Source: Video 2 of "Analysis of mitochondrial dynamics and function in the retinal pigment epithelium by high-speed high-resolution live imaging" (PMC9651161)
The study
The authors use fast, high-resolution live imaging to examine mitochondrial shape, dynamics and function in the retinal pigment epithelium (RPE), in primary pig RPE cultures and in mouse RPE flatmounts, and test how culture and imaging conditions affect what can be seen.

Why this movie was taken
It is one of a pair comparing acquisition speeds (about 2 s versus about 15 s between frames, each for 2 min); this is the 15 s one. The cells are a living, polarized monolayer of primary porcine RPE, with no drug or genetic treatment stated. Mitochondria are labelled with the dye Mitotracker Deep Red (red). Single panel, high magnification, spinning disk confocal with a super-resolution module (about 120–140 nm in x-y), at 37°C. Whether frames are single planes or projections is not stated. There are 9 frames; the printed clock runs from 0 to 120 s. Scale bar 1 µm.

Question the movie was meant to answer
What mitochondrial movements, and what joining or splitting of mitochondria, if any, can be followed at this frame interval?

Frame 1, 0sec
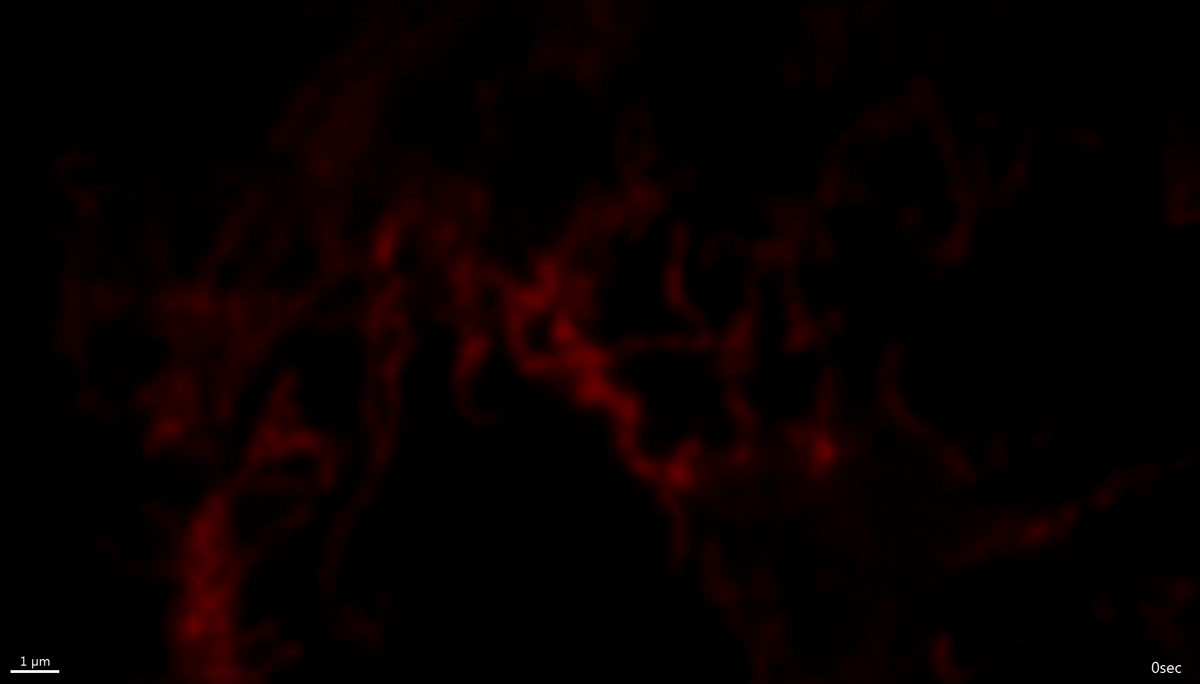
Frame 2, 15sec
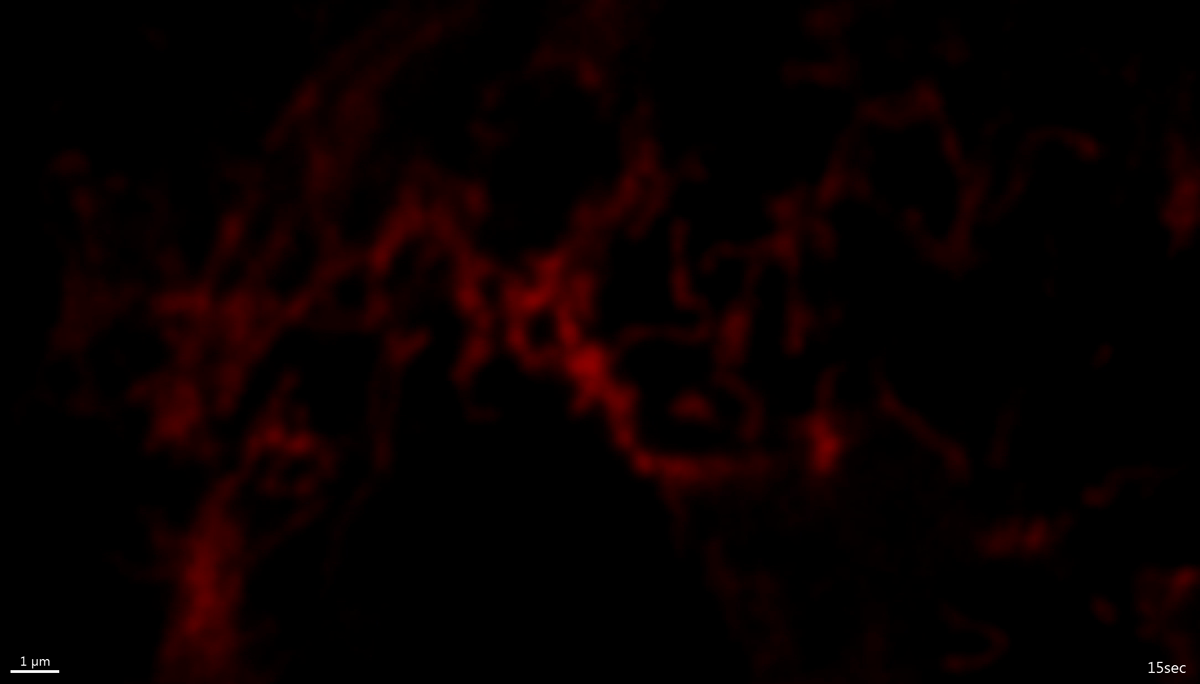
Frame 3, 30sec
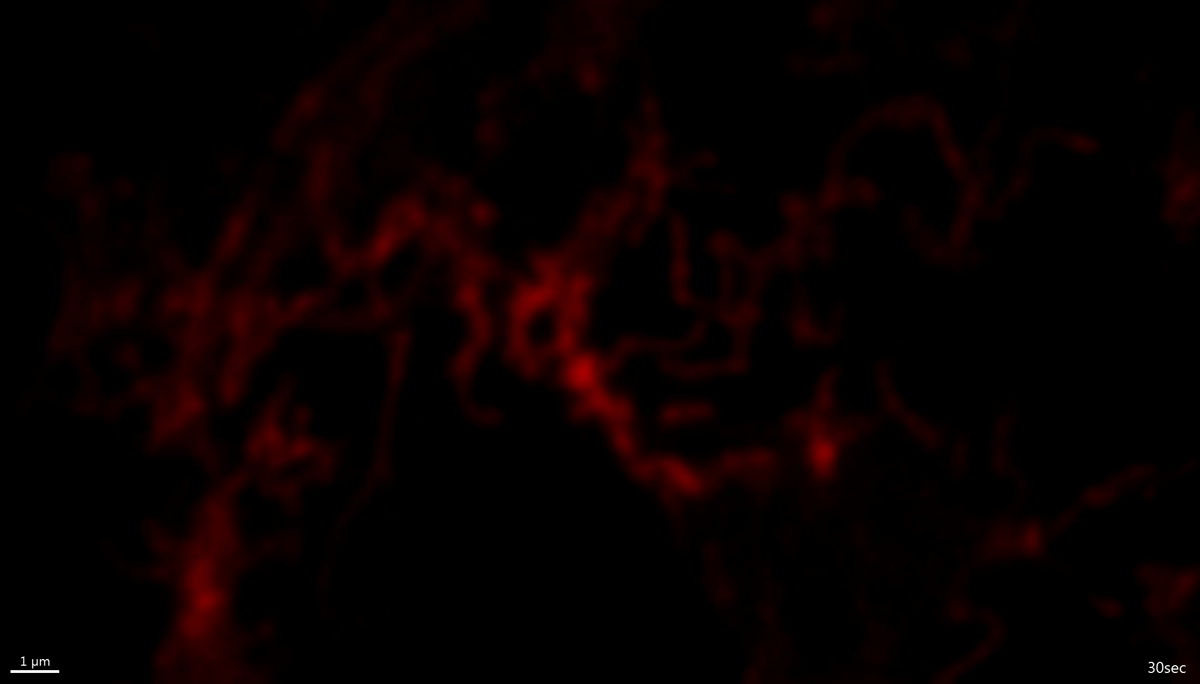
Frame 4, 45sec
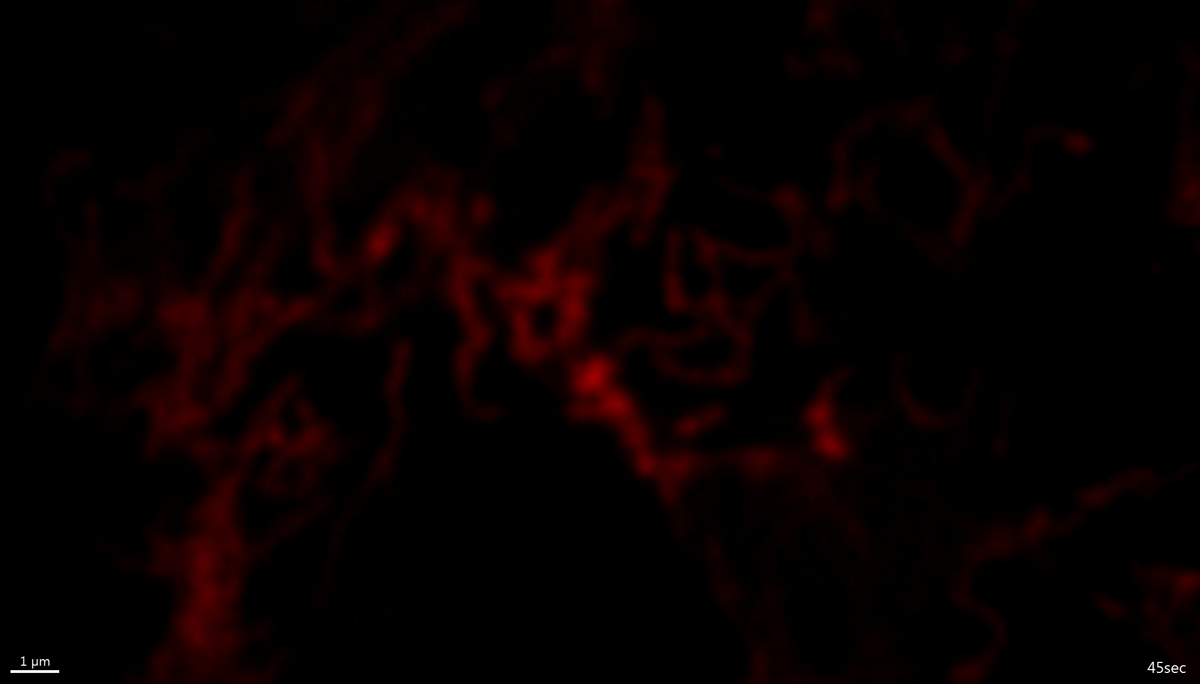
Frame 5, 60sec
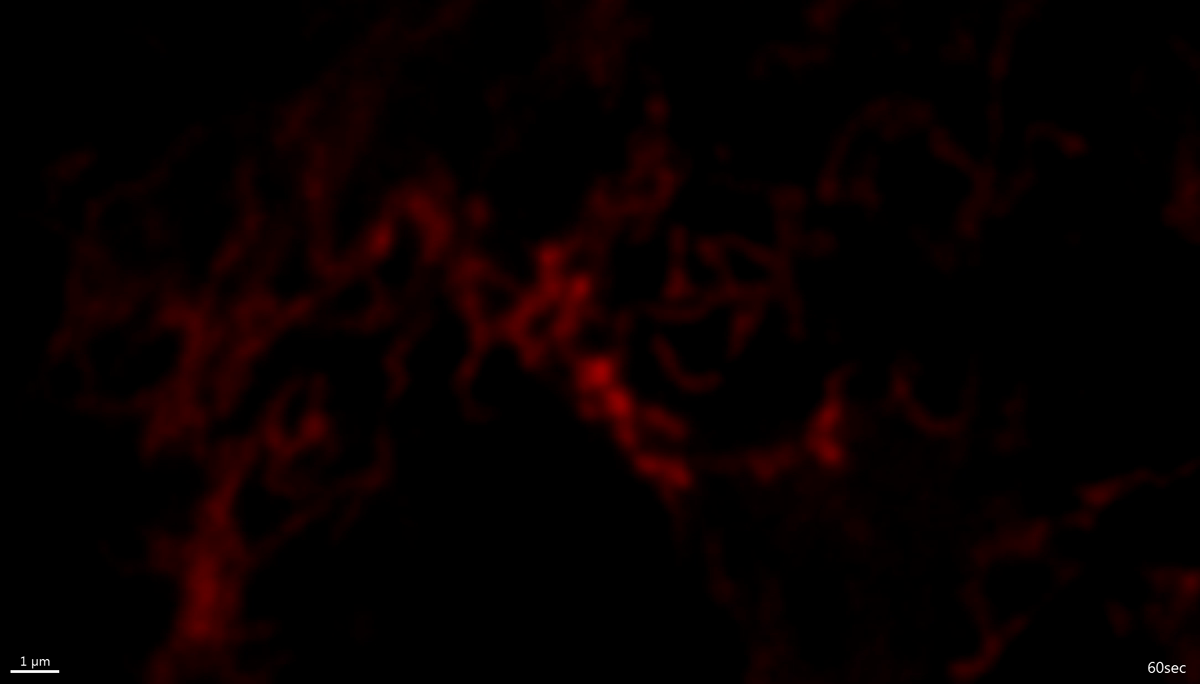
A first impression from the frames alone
A long-standing free limb ends as a 2 µm strand joined to a mitochondrion that had already tapered toward it. Seen: a thin limb hangs from the mesh with a free end in several frames up to 75 s. The bright mitochondrion below has an upward taper by about 45-75 s, before any visible link. At 90 s one straight, thin line joins them, and it persists at 105 and 120 s. Known: mitochondria can be drawn into thin tubes by kinesin and can fuse tip-to-side. Inference: both partners may extend along the same track before joining, which would be guided fusion rather than chance collision. A tether pulled up out of the mitochondrion is the main rival. This is the most durable new link in the movie.

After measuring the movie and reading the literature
Thin strand newly links mesh limb to mitochondrion
In one living pig retinal pigment cell, a loose mitochondrial branch and a bright mitochondrion almost 1 µm away became joined, as seen in the image, by a thin strand within 15 seconds and stayed so to the end of the movie, but in the 30 seconds before joining the mitochondrion's pointed tip leaned away from the branch, so the pictures do not show the two reaching toward each other.

Mitochondria in epithelial cells keep putting out thin branches that retract, break or join neighbours. The first reader saw one branch end as a lasting strand to a bright mitochondrion and suggested that both partners had been reaching for each other along a shared track.

What cannot be tested comes first. There is no microtubule label, matrix-transfer test or depth stack, and nothing between 75 and 90 s. Fusion, a track and a motor are therefore all unproven.

The joining is real in the image, as a single event. From 15 to 75 s, in five of five frames, no threshold connects branch and mitochondrion; from 90 s, in three of three, they are connected well above background. The gap at 75 s was 0.8-0.9 µm. Drift, bleaching and saturation do not explain this.

The reaching is not supported. The horn was there at time zero. At 45, 60 and 75 s it leaned to the right, 55-77 degrees off the branch tip. The gap widened after 30 s. The strand entered the left shoulder and a dim stub of the horn stayed on the right. Against my reading, at 15-30 s the horn did lie roughly in line with a faint side arm of the branch; that alignment was lost before joining.

The strand was brightest near the mitochondrion and then more even, while the branch lost half its signal. Material drawn into a stretched strand fits, from either side. The branch also almost lost its old upper attachment in the same interval, then partly regained it. That could be a hand-over under tension, or a shift in depth: blacks are clipped, plane or projection is not stated, and a small dip stays in the upper strand until 105 s.

Two of four other movies show similar linking. In Video 1 an arm briefly meets a small mitochondrion, though faintly. In Video 4 a tail that does point at its target extends, appears to stay attached for minutes and carries the matrix sensor; overlap in depth is not excluded. Videos 3 and 5 were not measured.

The paper uses this movie to compare frame rates; its stills stop at 15 s. Thin tubules that extend and then fuse into a network are published with motor and microtubule evidence (PMC7478960).

Verdict: one real, persistent new link in the image, most likely tubule extension with contact or fusion (about 60%); depth change or overlap is the main rival (about 28%). Low interest.

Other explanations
1. Change of depth or overlap (limb or an existing out-of-focus strand came into view, or objects cross in z), about 28%. For: stem and node fade in the same interval; background clipped to 0-1; Methods do not say plane or projection for this movie. Against: clear limb end and empty gap for several frames; link lasts 3 frames at the same shoulder.
2. Guided fusion, both partners extending along one track beforehand (first reader), about 7%. For: strand fairly straight; at 15-30 s horn and the limb's side arm were roughly aligned. Against: in 3 of 3 frames at 45-75 s the horn leaned 46-77 degrees off, the gap grew rather than shrank after 30 s, and a stub persists beside the strand. No microtubule label, so a track is untested.
3. Noise, compression, bleaching, drift or other, about 5%. Signal far above background, flat mean, small shifts.
Sub-mechanisms of the best explanation, not separable: tether drawn from the mitochondrion (for: bright lower half; against: limb signal also halves), limb stretched down (for: limb signal halves; against: brightest at the mitochondrion end), or the horn swinging left (against: leftover stub).

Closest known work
Nearest, opened (passages): PMC7478960, KIF5B-driven 'mitochondrial dynamic tubulation': thin tubules rapidly extended and retracted along microtubules, then fusing to form the network; tubules under and over 200 nm; cites GFP transfer through a transient tubular connection. Same: thin tubule linking neighbours in live mammalian cells. Differs: cell lines with motor and ER evidence; here primary polarized pig RPE, dye only. Left as new: only one more example, in RPE, with an old attachment weakening as the new link appears.
Abstract only: PMC3359327, paired fusion-fission sequences including kiss-and-run and fission-then-fusion in HeLa and MEF. PMC10998583, tail-like thin tubule that protrudes and disconnects under tension; opposite outcome. PMC6513570, free-ended and connecting nanotunnels in muscle EM; static.
The RPE search returned the source paper and no report of this event in the results shown.

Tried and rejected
Drift, bleaching and saturation: rejected. Strand visible on the same path before 90 s: not found in the displayed range, but clipped blacks limit this. Taper pointing at the limb at 45-75 s: rejected by angles; an earlier rough alignment with a side arm at 15-30 s is not rejected. Steady approach: rejected after 30 s. A seam at the limb's former tip: not clear; the dip sits near rows 311-319, above the old tip (about rows 343-358), and is gone by 120 s. Automatic tail tracing in Video 4 merges with a neighbouring strand and gives states only roughly.

